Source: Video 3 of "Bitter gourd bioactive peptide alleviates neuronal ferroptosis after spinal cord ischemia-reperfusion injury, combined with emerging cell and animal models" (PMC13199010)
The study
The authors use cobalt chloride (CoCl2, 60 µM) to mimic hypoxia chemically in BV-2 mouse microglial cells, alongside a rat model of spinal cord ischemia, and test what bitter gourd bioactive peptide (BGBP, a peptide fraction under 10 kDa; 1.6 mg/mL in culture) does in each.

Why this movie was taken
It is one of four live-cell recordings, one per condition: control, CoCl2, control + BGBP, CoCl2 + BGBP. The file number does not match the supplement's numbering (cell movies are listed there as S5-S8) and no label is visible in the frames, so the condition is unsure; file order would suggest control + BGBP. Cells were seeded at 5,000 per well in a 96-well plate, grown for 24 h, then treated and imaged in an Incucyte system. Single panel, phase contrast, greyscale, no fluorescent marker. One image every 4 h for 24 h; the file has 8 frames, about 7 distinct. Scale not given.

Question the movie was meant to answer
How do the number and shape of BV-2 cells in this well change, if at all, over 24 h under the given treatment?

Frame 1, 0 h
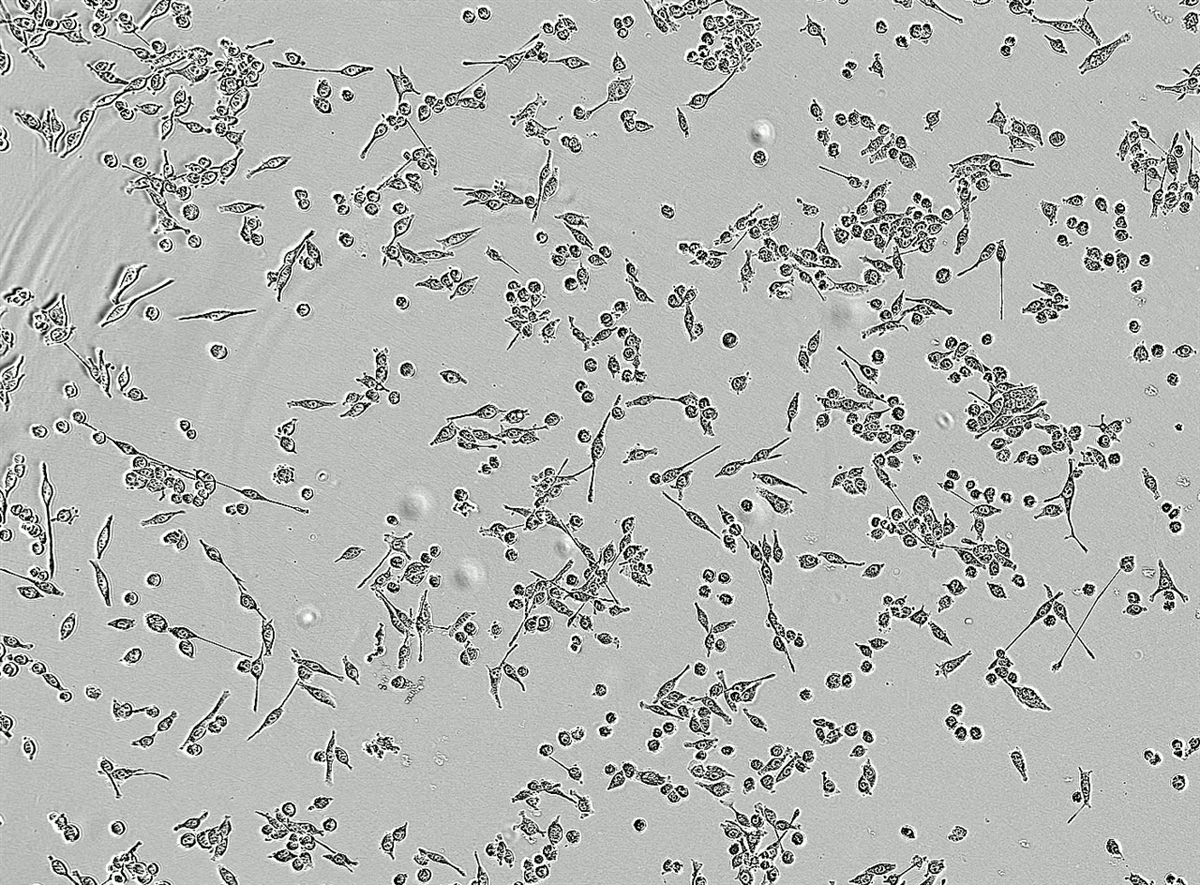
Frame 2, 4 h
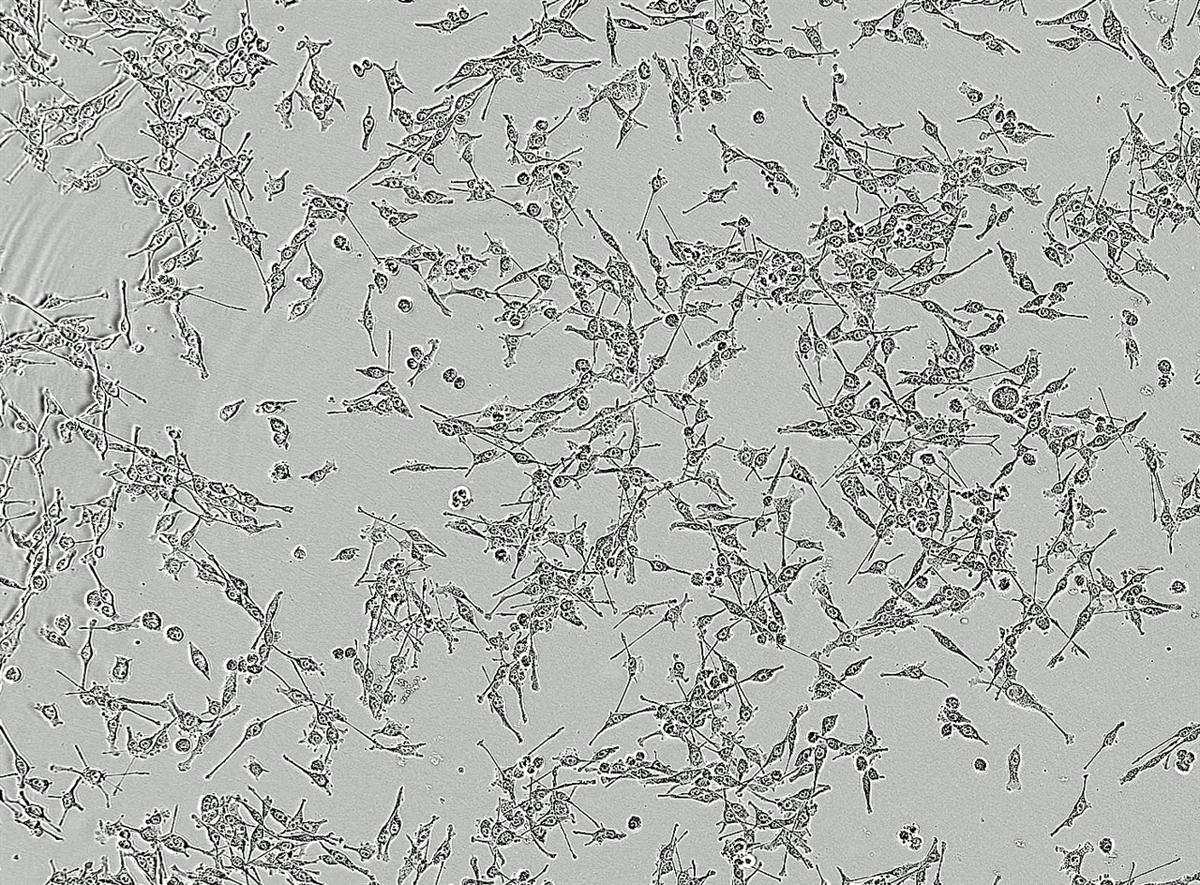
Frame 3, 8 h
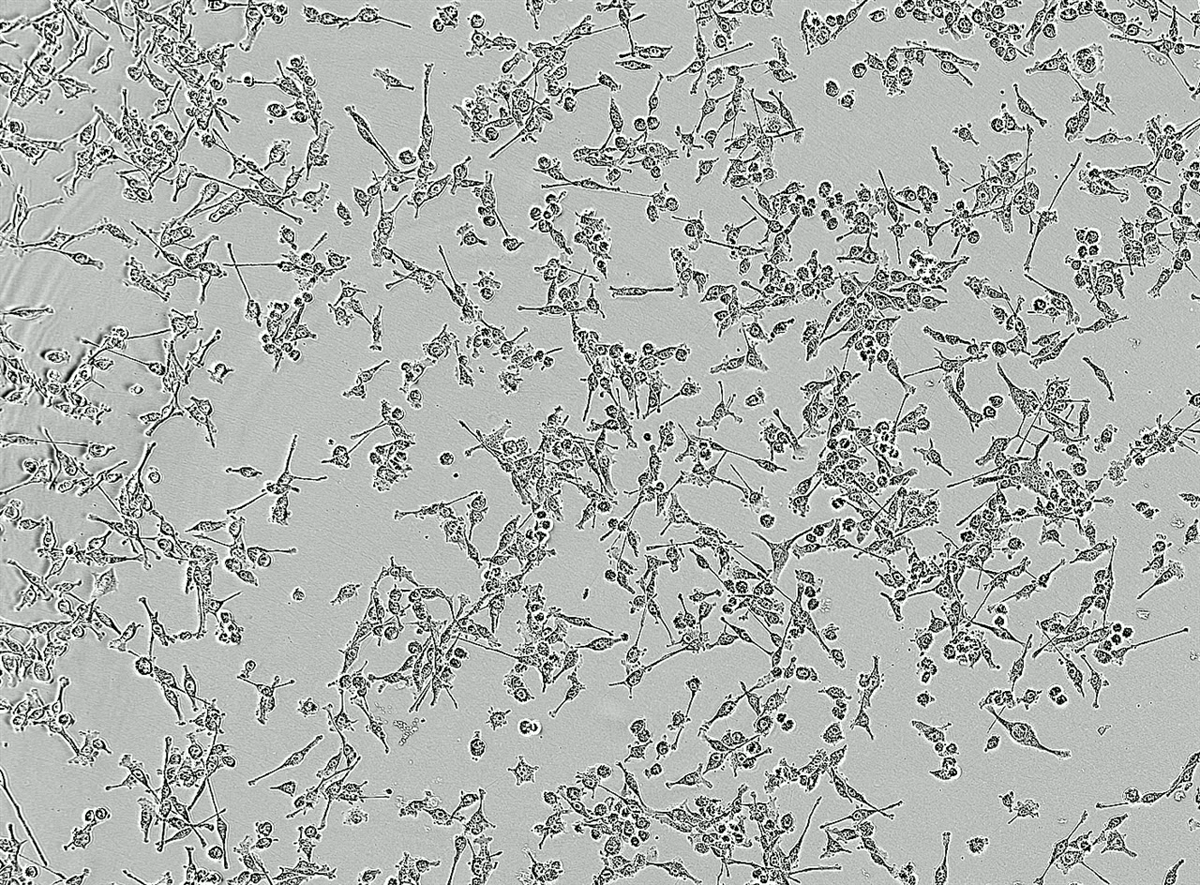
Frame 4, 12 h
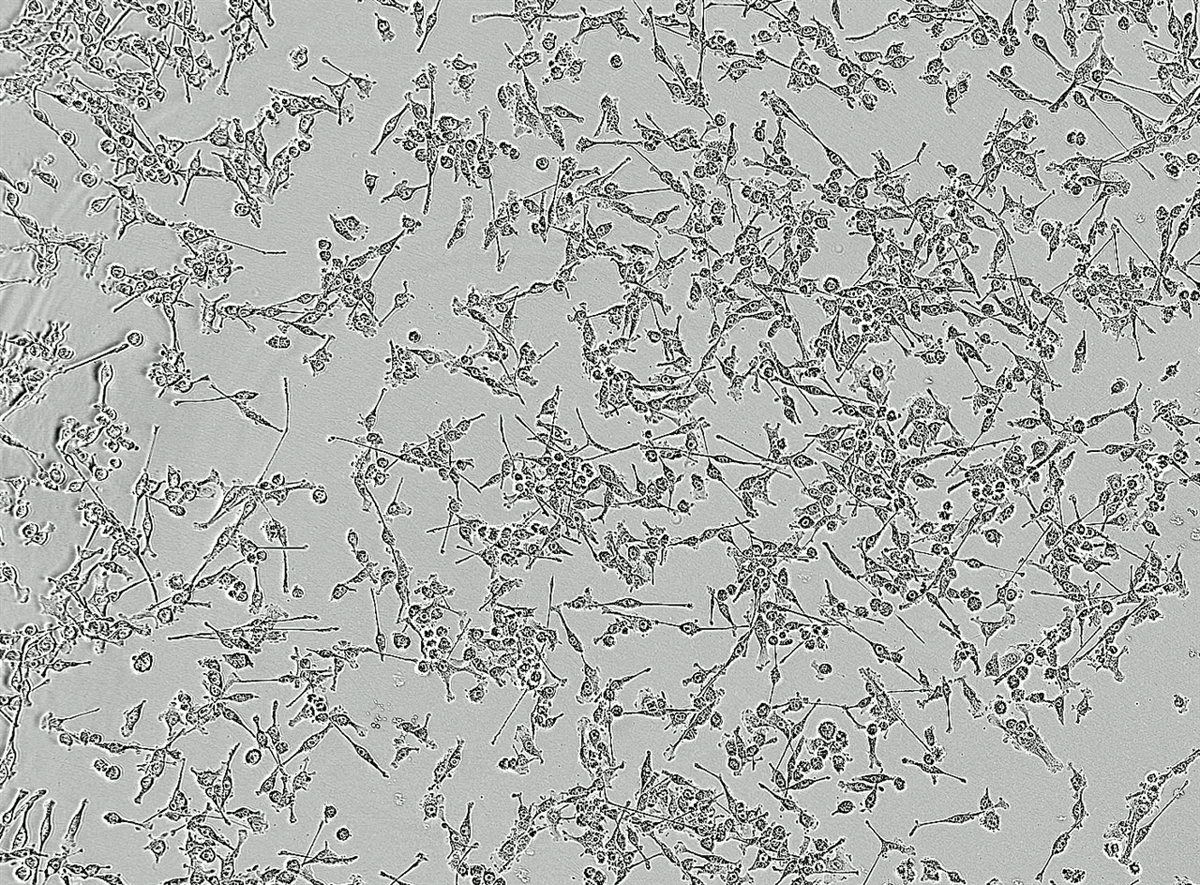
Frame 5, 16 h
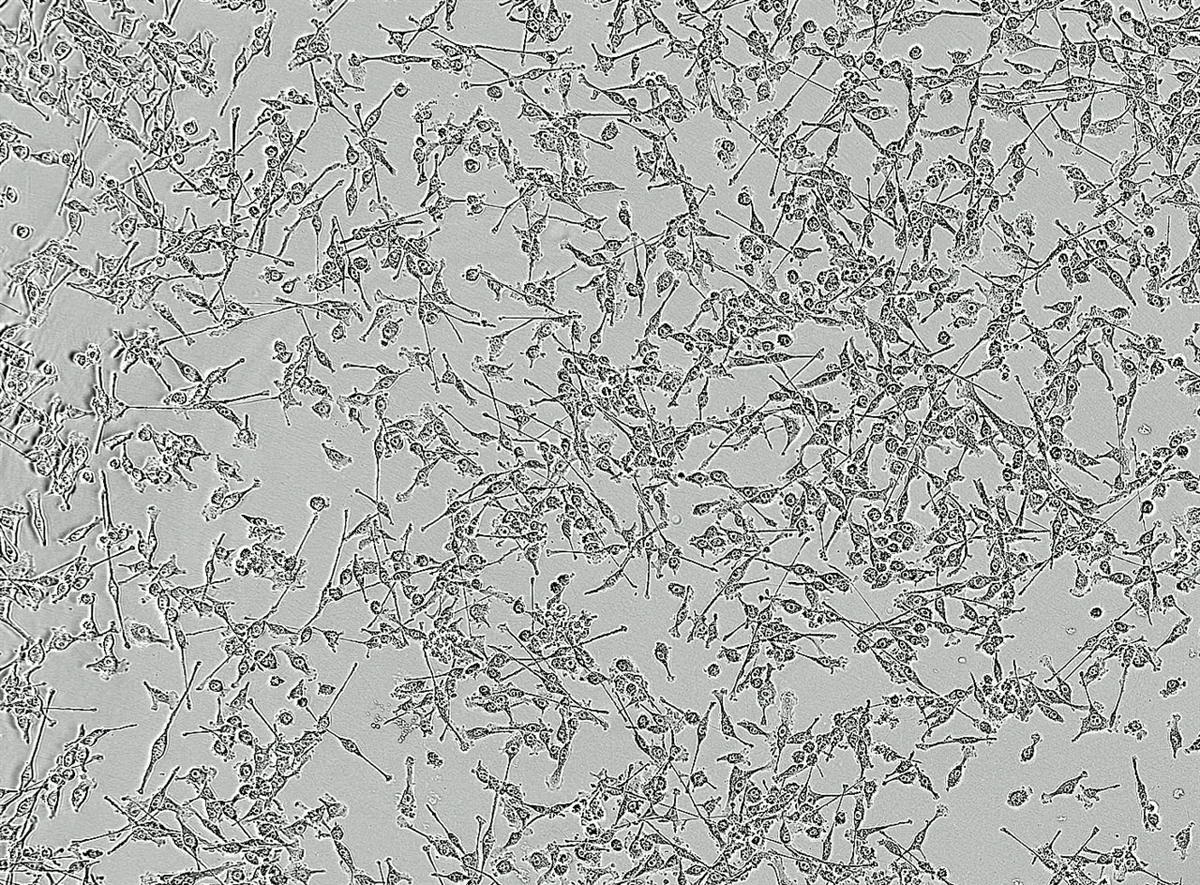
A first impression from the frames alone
BV-2 cells shorten together at 8 h after spreading, then partly re-extend by 12 h. Frames show that long processes dominate at 4 h, stubby or star-shaped cells at 8 h, and spindles partly return at 12 h, while cell bodies keep increasing. Per the notes, two other wells do the same. Established knowledge: dividing cells round up and actomyosin contraction retracts processes. Inference: replating or medium exchange may have partly synchronised the cycle, or a temperature or medium transient contracted cells that were not dividing. Most shortened cells stay attached and are not round, so mitosis alone does not explain it. The background does not predict a pulse, and a 0 h versus 24 h endpoint comparison would miss it.

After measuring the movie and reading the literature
Microglia stretch early, then briefly shorten
In one unlabelled well, mouse microglial cells stretched strongly in the first 4 hours and were about a third less stretched at 8 hours; a second well showed a much weaker stretch but a similar dip by one of two measures, so the cause is not settled.

First, what could not be tested: the wells are unlabelled, only 2 of 4 cell movies were seen, and no cell can be followed at 4 h spacing. Cause and mechanism are untested.

What is seen is clear in the main well. At 0 h many BV-2 cells are round; at 4 h long thin processes cross the field; at 8 h many cells are stubby or star-shaped yet attached; at 12 h spindles are commoner again. Line length per body runs 11.4, 25.8, 17.9, 21.5, then about 25-27. The 4-8 h fall is 30% and appears in 61 of 80 tiles; total length falls 14-33% by threshold. Focus does not explain it. A second measure, protrusions at the mask edge, agrees in direction but is weaker (2-18%, clear at 1 of 4 thresholds) and gives no significant recovery at 12 h.

Does it repeat? In part. Video_7 lacks the strong 4 h elongation (x1.22 against x2.23), and its 8 h fall by lines is within error (x0.91, 0.78-1.04). By protrusions, though, it dips as much as the main well (x0.80-0.88), and small round cells briefly rise from 12 to 30. So a shared event near 8 h, as the first reader proposed, stays open. What differs between the two wells is the size of the early elongation.

The source paper offers a lead on that. In Fig 3D both groups with BGBP jump to about 1.55 at 4 h and then stay nearly flat; the two without reach about 1.3. The main well's area curve lies nearest Ctrl+BGBP (RMS 0.12), in line with the file order. Video_7 is ambiguous between CoCl2 (0.19) and Ctrl (0.25). I infer, at about 40%, that BGBP or something in it speeds early spreading. The covered area grows 79% in 4 h, too fast for division alone, and then stands still. The authors report 204% of control at 4 h and 122% at 8 h and read faster growth. If the reading is confluence, part of it may be shape; my body counts cannot say how much.

Reversible, medium-dependent elongation of BV-2 cells is already published (PMC7768282), as is LPS-driven elongation (PMC5145874). What is left is a small new instance and a caution about one growth curve. The deciding test is nuclear counts and process length every 10 min in all four labelled conditions, with vehicle and endotoxin controls.

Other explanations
1. A shared event near 8 h (handling, temperature or medium transient, as the first reader proposed), about 30%. For: the protrusion dip and the short-lived rounding in Video_7 at the same frame. Against: dip by lines is weak there (x0.91, interval includes 1); Fig 3D Ctrl shows no 4-8 h plateau. It does not explain the much stronger 4 h elongation in the main well.
2. Partly synchronised division, about 12%. For: round objects 12, 30, 12 in Video_7 and doublets at 8 h in the main well. Against: in the main well round isolated objects go 7, 2, 5, and most shortened cells are attached and star-shaped. Most cells are in groups, so the count is weak.
3. Ordinary shuttling of BV-2 cells between long and round forms plus well-to-well variation, about 13%. For: only two wells, and Video_7 also dips at 16 h (x0.89, 0.79-0.99). Against: 61 of 80 tiles fall together in the main well.
4. Focus or segmentation as the whole cause, about 5%; the size of the fall does depend on method.
Endotoxin in the plant preparation is a sub-case of the best explanation. Published LPS elongation keeps increasing to 24 h, so it does not predict a dip; no endotoxin test was found in the paper.

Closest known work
Nearest: PMC7768282 (opened, passages). BV-2 cells elongate in rich medium and shuttle between round and elongated forms in 12 h imaging (with LPS); hypoxanthine prolongs the elongated state; frequent medium exchange gives more round cells. Same: reversible, medium-dependent elongation of the same line. Left as new: only that one well shows a population-wide 4 h rise and 8 h dip, alongside a growth curve that may partly read shape.
PMC5145874 (opened, passages): LPS increases long BV-2 cells over 24 h; sustained, not dipping.
PMC4917827 (not opened, abstract): rod-shaped primary microglia on scratched laminin; other trigger.
PMC13199010 (source, opened): plots the curve, not the shape.
Searches on bitter melon with microglia and on spreading versus confluence gave nothing closer.

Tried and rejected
My first version said Video_7 hardly shows the dip. That rested on the line filter alone; the protrusion measure run in both wells shows a similar dip, so I withdrew BGBP-specificity of the dip and lowered the probabilities. Isolated-cell aspect ratio was dropped: too few isolated cells. The 0.06 mask threshold filled nearly the whole field and was dropped. Body counts are too setting-dependent to split area into division and spreading. Focus, blur and duplicate frames were tested and do not explain the fall. One script failed on a missing import and was rerun.

